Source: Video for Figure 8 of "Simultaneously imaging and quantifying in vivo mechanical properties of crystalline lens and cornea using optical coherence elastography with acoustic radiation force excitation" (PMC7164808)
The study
The authors build an optical coherence elastography system in which a focused 4.5 MHz ultrasound transducer pushes on the eye (200 µs burst) and a 1310 nm swept-source OCT (100 kHz) records the tissue motion. They use it to assess the elasticity of rabbit lens and cornea.

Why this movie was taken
The lens is an inhomogeneous solid, so the authors wanted a three-dimensional view of its response to the push. This is a single-panel, time-lapse 3D Doppler OCT rendering of the lens of a 12-week-old rabbit (presumably in vivo; not stated for this figure). Signal is Doppler phase change, i.e. local axial displacement, not anatomy; the colour scale is not given. The method records repeated A-lines at each position, repeating the push each time. The excitation is reported at 0.15 ms. The printed clock runs from 0.15 to 1.10 ms. No scale bar is visible.

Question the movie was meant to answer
How does the displacement in the lens change in space and time after an acoustic push?

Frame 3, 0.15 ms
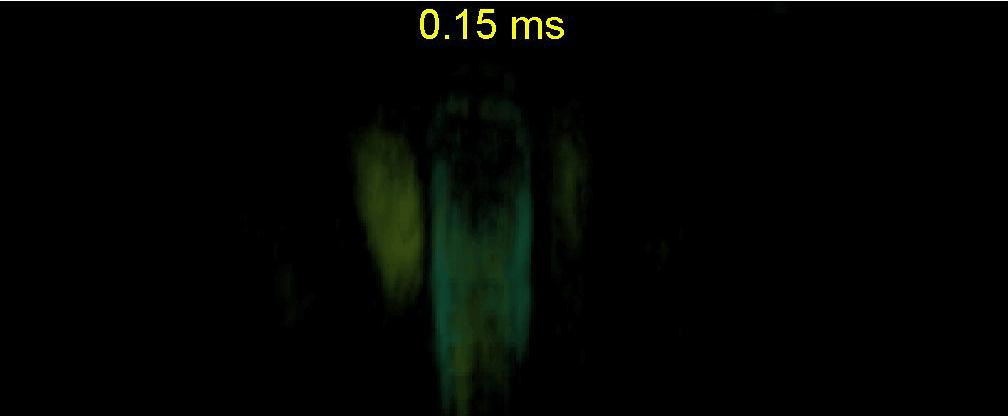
The crystalline lens is a transparent, avascular solid: an elastic collagenous capsule, a single layer of epithelium beneath its front surface, and a mass of long fibre cells packed with crystallin proteins. New fibres are added outside older ones, so water content, protein concentration and cytoskeleton vary with depth, and in many mammals cortex and nucleus differ in stiffness. That stiffness governs how the lens changes shape under zonular tension, although rabbits accommodate only weakly. Here a brief ultrasound push tests it: the tissue is displaced, its elasticity pulls it back, and the disturbance should spread sideways as a shear wave, faster where the tissue is stiffer.

The lens is still at 0.05 ms and stirs faintly on the push axis, at mid-depth, by 0.10 ms, so the push has begun before the reported 0.15 ms. By 0.15 ms a column of tissue running along depth, probably the region under the ultrasound focus, carries Doppler signal strongest along its flanks and weak near its top. Bands of a different phase value lie on either side, one much stronger, separated from the column by quiet tissue. They probably move the opposite way: a nearly incompressible lens pressed in at one place should bulge beside it. The unequal sides could reflect fibre inhomogeneity or an off-axis push. Elsewhere, darkness means no detectable axial motion, not absent lens.

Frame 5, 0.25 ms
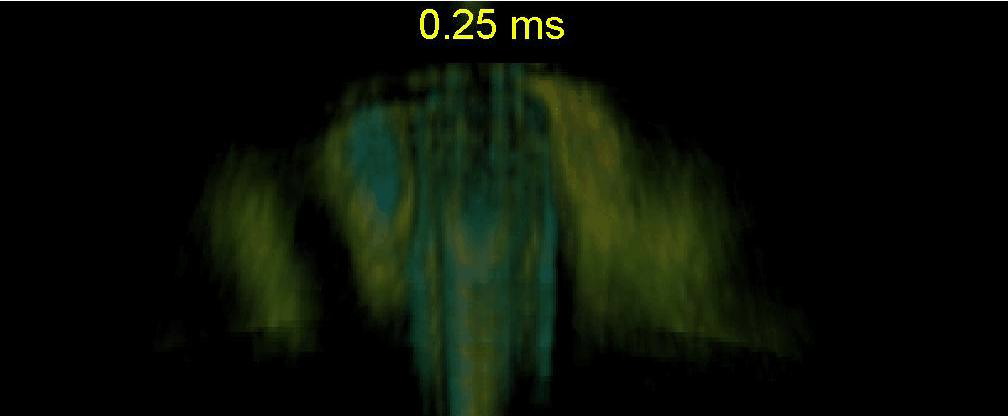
The lens is responding over a wide area while the push is still on: by 0.20 ms tissue well outside the inner bands is moving, and by 0.25 ms these outer zones have broadened. On one side they merge with the inner band; on the other, quiet tissue remains between. Within one 0.05 ms step they appear up to about two column widths beyond the column, whose own edge advances only a small fraction of that. This is too abrupt for the disturbance to have been handed from fibre to fibre as shear. The nearly incompressible lens, or the eye as a whole, is more likely giving way around the push. A shear front would be the slow widening at the column's edge.

Away from the axis, the domed upper limit of the signal probably follows the curved front of the lens; above the column it is cut off flat, so the surface cannot be followed there.

The initially weaker flank is now the more extensive, which argues against a simple fixed side bias. A core of different phase grows inside the opposite band, and the column becomes striped; both could mean local reversal, but phase wrapping from larger displacement would look similar. With a 200 µs burst, forcing probably still overlaps any recoil.

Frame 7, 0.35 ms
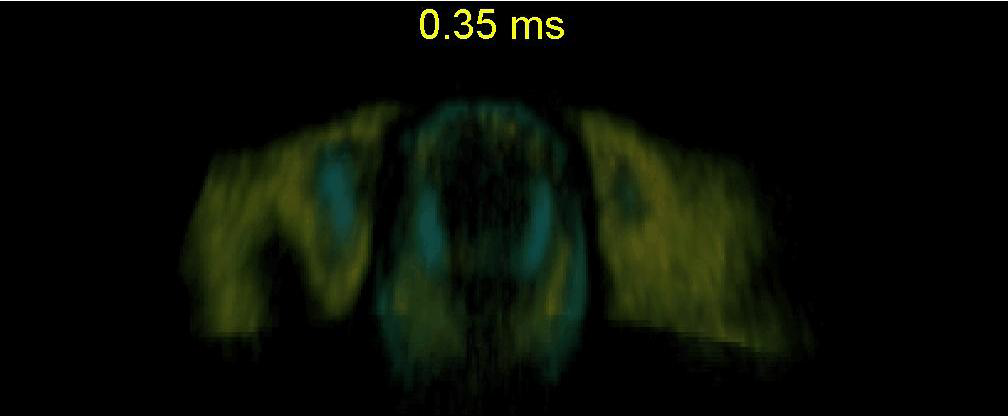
The lens is now passing from being pushed to relaxing, and the disturbance is leaving the focus. Between 0.30 and 0.35 ms the striped central column abruptly loses its core and deep signal, leaving quiet tissue flanked by two lobes beneath a thin arch that probably follows the anterior surface. The column had moved since 0.10 ms, about as long as the 200 µs burst, so its sudden stop probably marks the end of forcing, with elastic recoil of the fibre mass taking over. The quiet core could be at rest or momentarily turning around. Signal that had reached forward of this arch on the axis vanishes in the same step, so it was probably produced by the ultrasound rather than by lens tissue.

The side bands have separated from the column, and the core inside one drifts steadily outward, the first good sign of a travelling shear disturbance. A fainter core now appears on the other side, so the response is becoming more symmetrical, though phase wrapping remains possible. The outer limits advance little, which fits a broad response rising in place better than a wavefront. On one side, the recruited zones join near the front but stay separated deeper, which may reflect depth-dependent stiffness or the angle of the wavefront.

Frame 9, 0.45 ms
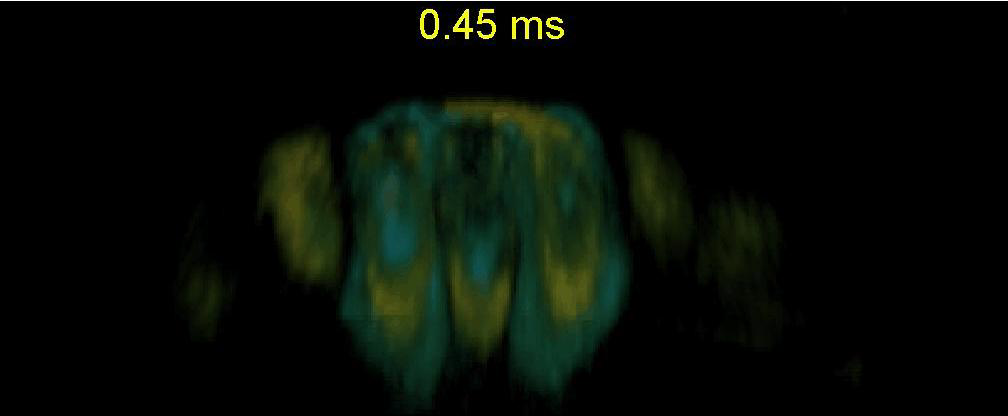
The lens is rebounding at the focus while the first disturbance dies away at its flanks. The tissue under the push, quiet at 0.35 ms, begins moving again at 0.40 ms and forms a third lobe by 0.45 ms. This favours a momentary turning point over rest: the fibre mass probably stored elastic energy during the push and is now springing back. Nothing shows yet whether it overshoots its resting position. The front surface above the focus also switches phase value, but with no quiet step between, so wrapping during fast motion fits at least as well as reversal of the capsule and outermost fibres.

The two older lobes, the quiet boundaries beside them and the inner side bands all shift outward on both sides, strengthening the case for a travelling shear wave. The side bands shrink and lose their cores. The outermost zones fade largely in place and on both sides together, as a broad response to the push would when forcing ends, rather than as a wave moving on. In all three lobes, cup-shaped zones of another phase value lie deeper. These could reflect depth-dependent timing or stiffness, but nested contours also fit phase wrapping.

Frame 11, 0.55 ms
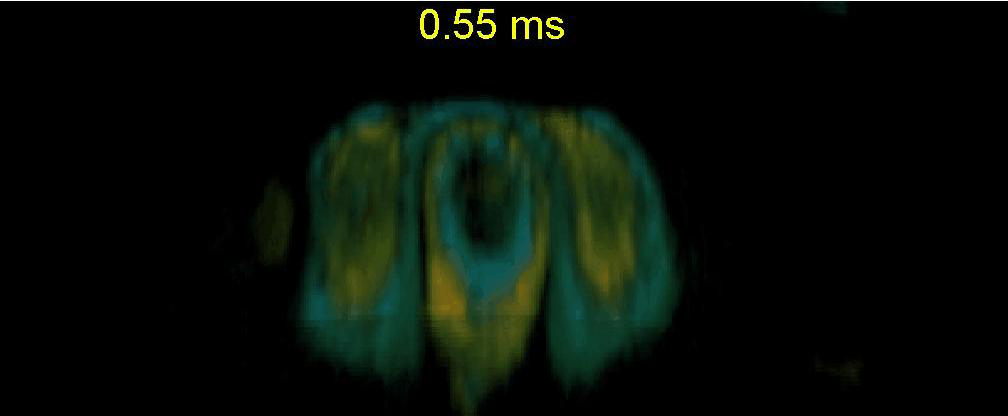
The lens is in strong rebound at the focus, while the preceding half-cycle moves outward and weakens. The central lobe widens and deepens, and the two flanking lobes and the quiet lines separating them from it shift outward on both sides. Fibre tissue is probably handing stored elastic energy sideways as shear. The lead bands disappear first on one side, while the other keeps a shrinking, outward-drifting remnant, consistent with viscous loss and spreading.

Within the central lobe, opposite phase values now meet directly, strongest against strongest, with no quiet line between them. Real reversal should pass through zero, as it appears to between lobes, so phase wrapping is the better reading. The dark core may therefore be the fastest-moving tissue, not still tissue. The flanking lobes lose their inner core, which fits falling amplitude. The surface above the focus returns to its earlier value soon after switching away from it. Two switches in so short a time fit wrapping and unwrapping in one continuing motion better than two true reversals.

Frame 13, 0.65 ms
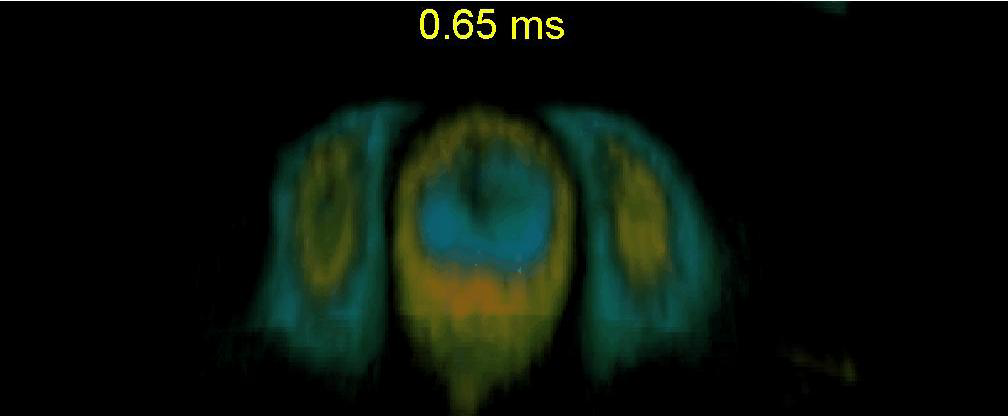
The lens appears to have passed its fastest rebound at the focus, while neighbouring fibre tissue is still being recruited into it. The central lobe widens steadily on both sides, but its dark core shrinks and gives way to strong signal. If that core was wrapped phase, the focal fibres are now slowing, probably as stored elastic energy is spent or passed sideways. If it was quiet tissue, they are speeding up instead.

The surface above the focus goes dark at 0.60 ms, then takes the central lobe's phase value by 0.65 ms. This passage through zero supports true reversal, with the capsule and outer fibres lagging the deeper tissue.

The older lobes and the quiet boundaries inside them move outward together on both sides, as a travelling shear wave should. Their cores shrink, consistent with viscous loss and spreading, and the last lead-band remnant disappears. One lobe's outer edge flares further out at depth, perhaps reflecting stiffer inner lens or wavefront tilt.

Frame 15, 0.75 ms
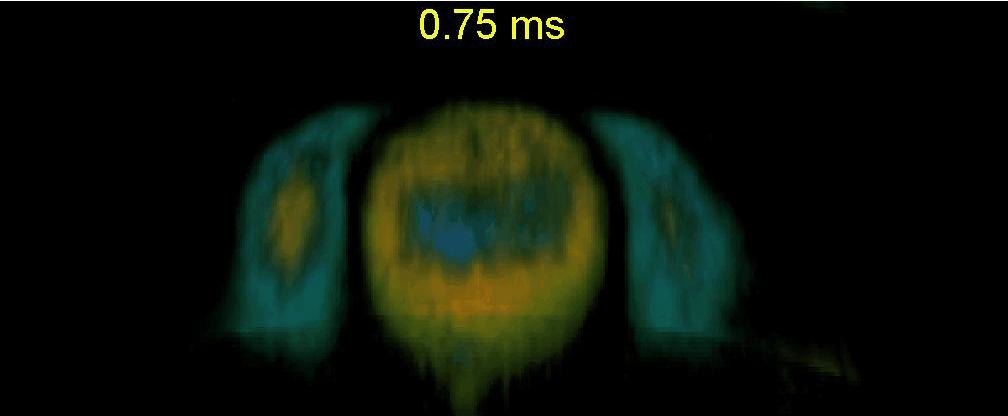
The focal fibre tissue is probably slowing within the same rebound half-cycle, while that half-cycle spreads outward through the lens. The central lobe's core passed from dark to weaker and then stronger opposite signal by 0.70 ms; by 0.75 ms it has shrunk and broken up, giving way to the lobe's own phase value. This order fits unwrapping as speed falls, and strengthens that reading over quiet tissue speeding up. The dark mottling is probably mixed values near the wrapping limit. Slowing is uneven: the lobe's value thickens downward from the front and one side of the core fades first, perhaps through an off-axis push or uneven fibre stiffness.

The lobe's rim strengthens as it moves outward, so neighbouring fibres are still being recruited. The quiet boundaries advance similarly on both sides. The older lobes move outward too, but their outer edges advance less on one side, and the core there nearly vanishes, consistent with viscous loss and spreading.

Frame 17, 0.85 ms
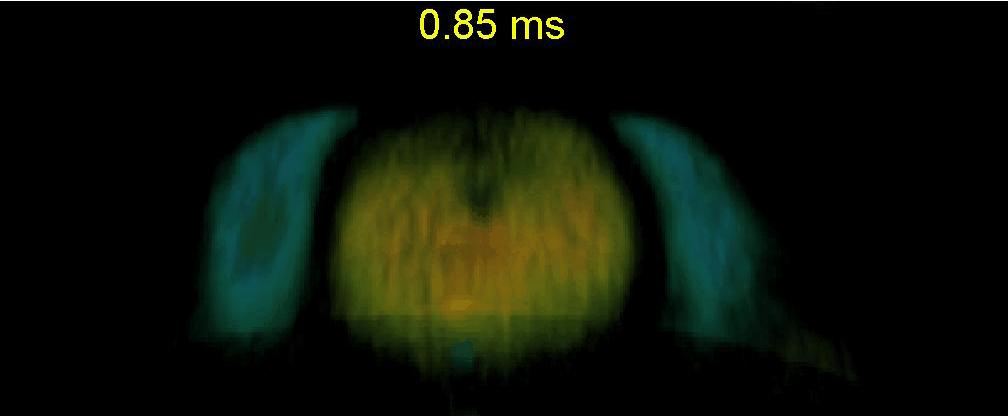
The focal fibres are slowing through the end of their rebound, and the front of the axis seems to be nearing its next turning point first. The opposite-valued core is gone by 0.80 ms, replaced by the lobe's own strong signal, which then weakens at the front. That order supports phase wrapping ending as speed falls.

A quiet notch grows down the axis from the front surface, and the deep tail fades by 0.85 ms, while strong motion persists at mid-depth and extends into the flanks. Fibre tissue is probably passing its motion sideways as shear, although poor signal could contribute to the notch. The front now leads deeper tissue, so the lag I noted at 0.65 ms is not a fixed property. A small opposite-valued spot deep on the axis could be local reversal or an artefact.

The quiet boundaries keep advancing on both sides. The older lobes lose their cores, one leaving only a dim patch, and the other lobe narrows, consistent with continued loss and spreading.

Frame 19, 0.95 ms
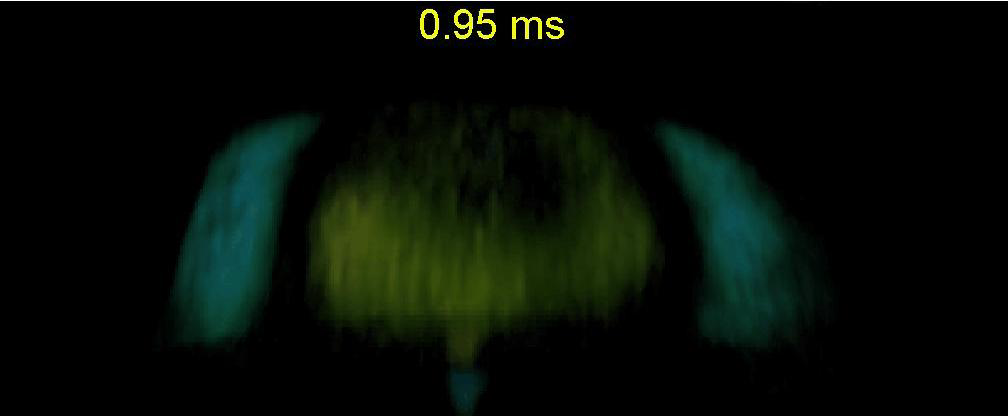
The focal fibres are running down at the end of their rebound, from the front of the lens inward. The central lobe loses its strongest signal by 0.90 ms and dims further by 0.95 ms, while the quiet notch widens into a hollow, further on one side. No clear opposite motion has filled that hollow, so the front tissue may be settling through viscous loss rather than turning around, as I suggested at 0.85 ms. This half-cycle, begun near 0.40 ms, is far longer than the first, so recoil appears slower than the driven motion.

The rebound still spreads sideways, but weakly. The older lobes keep moving outward, and the last dim core fills in by 0.90 ms, as wrapped phase would when amplitude falls. Both lobes lie further out at depth, which makes a one-sided tilt less likely and could reflect stiffer inner fibres or the push's geometry.

The small opposite-valued spot persists, then sits deeper beyond a narrow axial tail; it remains unexplained.

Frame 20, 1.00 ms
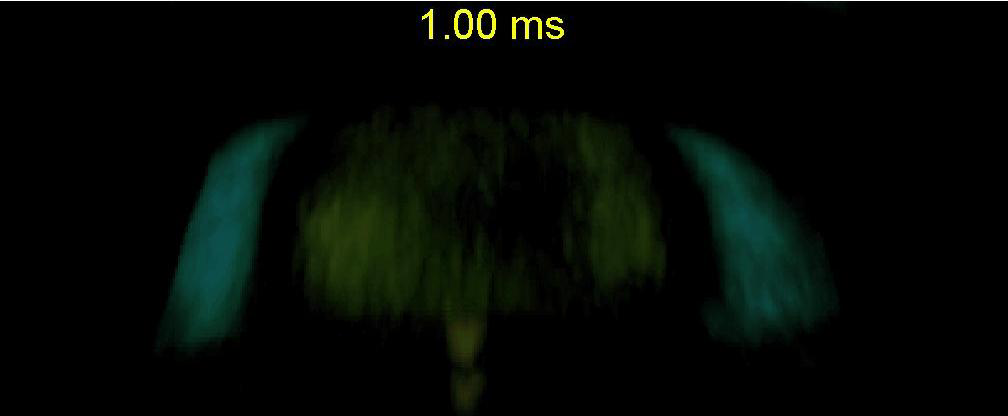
The focal fibre tissue has nearly stopped moving, and what is left of the rebound now sits to either side of the push axis. The hollow in the central lobe deepens through mid-depth, leaving two dim flanks joined by faint signal, the flank away from the hollow being stronger. Still no clear opposite motion fills the centre, which favours heavily damped settling over ringing, though a slow turning point would look the same. A quiet centre does not show that the fibres are back at their resting position.

The rebound's outer rim and the inner boundaries of the older lobes still move outward on both sides. The outer edge of one older lobe has stopped and the other is slowing, so the lobes are squeezed thinner as they dim. That fits a shear wave running out of visible lens, perhaps at the pupil margin, as well as viscous loss.

The deep axial tail persists as tissue above it fades, and the opposite-valued spot below it has taken the tail's value across a thin quiet gap. That could be late, local motion of deep fibres, but so narrow a feature could also be a phase artefact.

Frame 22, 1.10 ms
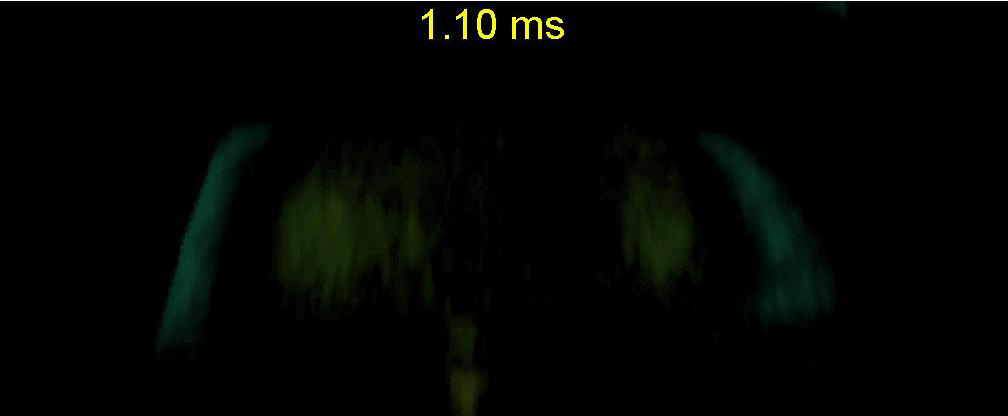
The focal fibre tissue has come almost to rest about 1.0 ms after motion first appeared, and the rebound has split into two weak patches travelling away from the axis. The hollow now runs through mid-depth, while the patches' outer rims advance on both sides. No opposite motion has appeared at the focus, which strengthens heavily damped settling over ringing, although a slow, weak reversal could still lie below detection. Energy carried away sideways as shear would quiet the focus too, so viscosity need not explain all of it. The patch on one side stays broader, perhaps from uneven fibre stiffness or an off-axis push.

The older lobes thin and dim as their inner boundaries move outward at an unchanged pace, while their outer edges are now nearly fixed on both sides. The shear wave is probably leaving the visible lens, perhaps at the pupil margin, so this narrowing cannot all be read as viscous loss.

The deep axial signal shifts strength toward its lower part without spreading sideways, making an artefact more likely.

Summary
The crystalline lens is a soft elastic solid of crystallin-packed fibre cells inside a collagenous capsule. Pushed briefly, it stores elastic energy, recoils and passes motion sideways as shear while viscosity removes energy. Motion first stirs on the axis at 0.10 ms; at 0.15 ms it is an axial column with bands beside it. Tissue further out moves by 0.20 ms, too abruptly for shear, so the lens or whole eye probably gives way around the push. At 0.35 ms the axis goes quiet between two lobes, probably as the push ends and recoil takes over. A central rebound lobe forms by 0.45 ms and broadens; its core of different phase value probably reflects phase wrapping during fast motion. The focal tissue then slows, from the front inward by 0.85 to 0.95 ms. By 1.10 ms it is almost still, with two weak patches beside the axis and thin outer lobes, which fade almost completely by 1.30 ms. No clear second reversal appears, which favours heavily damped settling over ringing.

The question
The movie answers this partly. It shows the pattern: motion starts at the focus (0.10 to 0.15 ms), a broad response rises and fades in place beside it (0.20 to 0.50 ms), the focus rebounds (from 0.40 to 0.45 ms), and motion fades from the axis outward (0.95 to 1.30 ms). The quiet boundaries between lobes move outward from about 0.45 ms and, between 0.65 and 1.10 ms, at a nearly constant pace that is similar on both sides, the best evidence for a travelling shear wave. It does not give displacement size, absolute direction or wave speed in metres per second, because there is no phase scale or scale bar and wrapping is likely. Doppler phase change also reports motion between successive A-lines, so quiet tissue may be paused while still displaced. Stiffness therefore cannot be calculated from these frames.

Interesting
First, the focal rebound lasts from about 0.40 to 1.00 ms, more than twice as long as the driven motion, and ends without clear reversal. In the paper's companion cross-section movie the lens also makes one main rebound and quiets while the cornea goes on reversing. Lens tissue may be strongly viscous, although energy leaving sideways would also quiet the focus. Confidence is moderate; unwrapped recordings with varied burst lengths, fitted to a viscoelastic model, would test it.

Second, the front surface passes through zero only at 0.60 ms, after deeper tissue has begun to rebound, yet quiets first by 0.85 to 0.95 ms. Capsule and outer fibres may respond differently from inner fibres; in isolated pig lenses, removing the capsule roughly halved surface wave speed (PMC10034121). Surface waves may also interfere. Confidence is low to moderate; compare isolated lenses with and without capsule.

Third, from 0.65 to 1.10 ms the inner boundaries of the outer lobes move roughly a fifth to a third faster at depth than near the front, on both sides. Inner fibres may be stiffer, but lens curvature or the push's shape could explain it. The outer edges stop at a sloping limit, perhaps the iris margin. Confidence is low; measure depth-resolved wave speed in young and old lenses and in a uniform lens-shaped phantom.

